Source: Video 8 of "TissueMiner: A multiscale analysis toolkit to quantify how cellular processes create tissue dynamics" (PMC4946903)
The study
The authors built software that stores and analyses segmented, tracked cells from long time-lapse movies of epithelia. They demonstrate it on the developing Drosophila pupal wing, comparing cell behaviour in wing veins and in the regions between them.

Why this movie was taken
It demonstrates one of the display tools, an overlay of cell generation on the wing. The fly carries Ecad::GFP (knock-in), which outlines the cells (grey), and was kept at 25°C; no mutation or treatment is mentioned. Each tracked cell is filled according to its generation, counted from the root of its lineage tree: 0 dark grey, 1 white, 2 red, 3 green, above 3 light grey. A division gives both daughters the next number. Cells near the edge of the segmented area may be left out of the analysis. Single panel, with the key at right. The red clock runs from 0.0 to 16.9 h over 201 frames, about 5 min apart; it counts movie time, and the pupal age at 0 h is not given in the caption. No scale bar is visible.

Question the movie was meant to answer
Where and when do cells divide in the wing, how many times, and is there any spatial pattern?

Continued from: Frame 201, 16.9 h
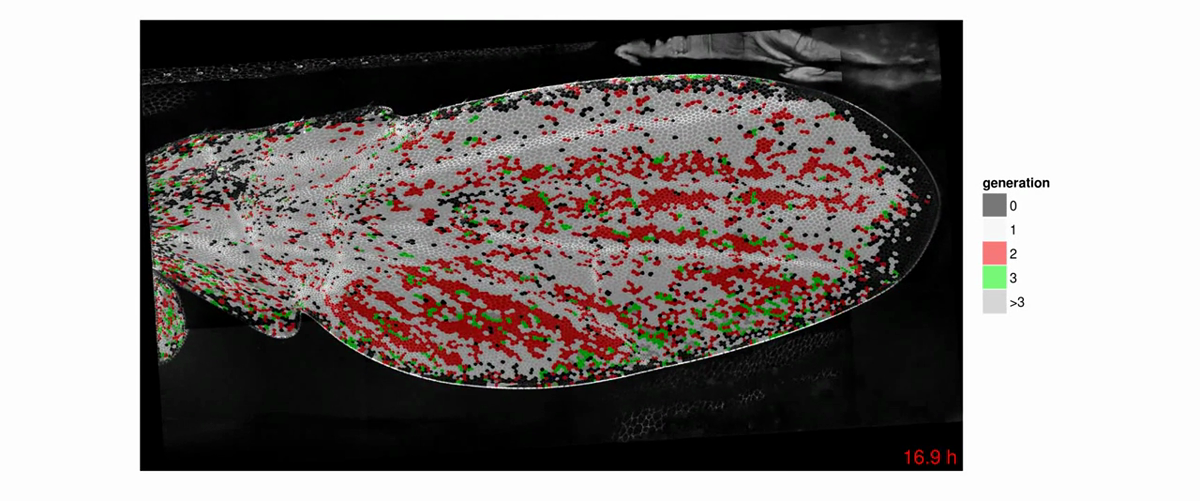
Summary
The Drosophila pupal wing blade is an epithelium whose cells, joined by E-cadherin junctions, divide while the hinge narrows and the whole sheet changes shape. Companion movies of the same wing date it from about 15 to 32 h after puparium formation. By 1.3 h many generation 0 cells have divided, mostly proximally; the rapid start suggests release from G2, which this movie does not show. By 2.7 h distal cells still form long undivided territories, and these are nearly used up by 4.6 h. A second round builds proximodistal bands beside the midline by about 6 h, then spreads through the posterior blade until 8.6 to 9.6 h. After 10.7 h new divisions are few, matching the exit near 24 h known from other work [PMC5155522], and the map changes little until 16.9 h.

Meanwhile the hinge narrows. A posterior notch opens by 1.3 to 2.7 h and moves proximally out of view, and a second one forms between a hinge lobe and the blade by 10.7 h. The base of the blade is drawn proximally while the outer tip shifts little, so the blade lengthens; L3 gains about a third. This fits hinge contraction against distal attachment to the cuticle through Dumpy [PMC4574473]. Flow slows from about 8 h in the mid-blade and after about 13 h at its base. Lines of brighter, closely spaced junctions, very likely prospective veins, emerge from about 6 to 7 h, are clear by 8.6 h and level off near 12 h.

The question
The movie answers this partly, and well for the overall pattern. Most blade cells divide once, largely by 4.6 h, proximal before distal (2.7 h frame). A second division is concentrated in bands beside L3 and distal L4 and in the posterior blade (6.6 and 10.7 h). Most cells in the presumed vein strips, the anterior blade and the proximal sheet stay at generation 1, while some near the hinge and around proximal L3 stay at 0 (16.9 h).

Exact counts are less secure. Generation 3 calls cluster where tracking is hard, 1 and >3 fills look alike, margin cells are excluded, and divisions before 0 h are uncounted.

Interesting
1. Generation 1 strips between second-round bands become the bright junction lines, and both sharpen together from about 6 to 9 h. In the veins marked by the authors, 10 to 25% of the area reached generation 2 or more, against 37% beside them. Yet the veins do not share one clock: at 2.7 h about 77% of distal L3 was undivided but only 36% of L2. Vein fate may therefore limit a second cycle without setting the time of the first. I am confident of the alignment, less of the cause. Test: image a vein marker with FUCCI, then shift vein fate by altering EGFR or Notch signalling.

2. Patches near the hinge, and small groups along proximal L3 and the presumed anterior crossvein sensillum, remain at generation 0 after the blade stops dividing. These cells may be quiescent or G2-arrested, perhaps as distinct regional fates. I am moderately confident they persist, although crowding impairs tracking and neighbour exchange scatters them. Test: score FUCCI there, and express String in clones to see whether they divide.

3. The base of the blade and the notch beside the hinge lobe keep moving from 10.7 to 13.2 h with few divisions. Reshaping at this stage may rely mainly on contraction, cell shape change and neighbour exchange. I am confident of the timing, not the forces. Test: block mitosis with temperature-sensitive Cdk1, and separately cut the hinge or remove Dumpy, then compare flow.

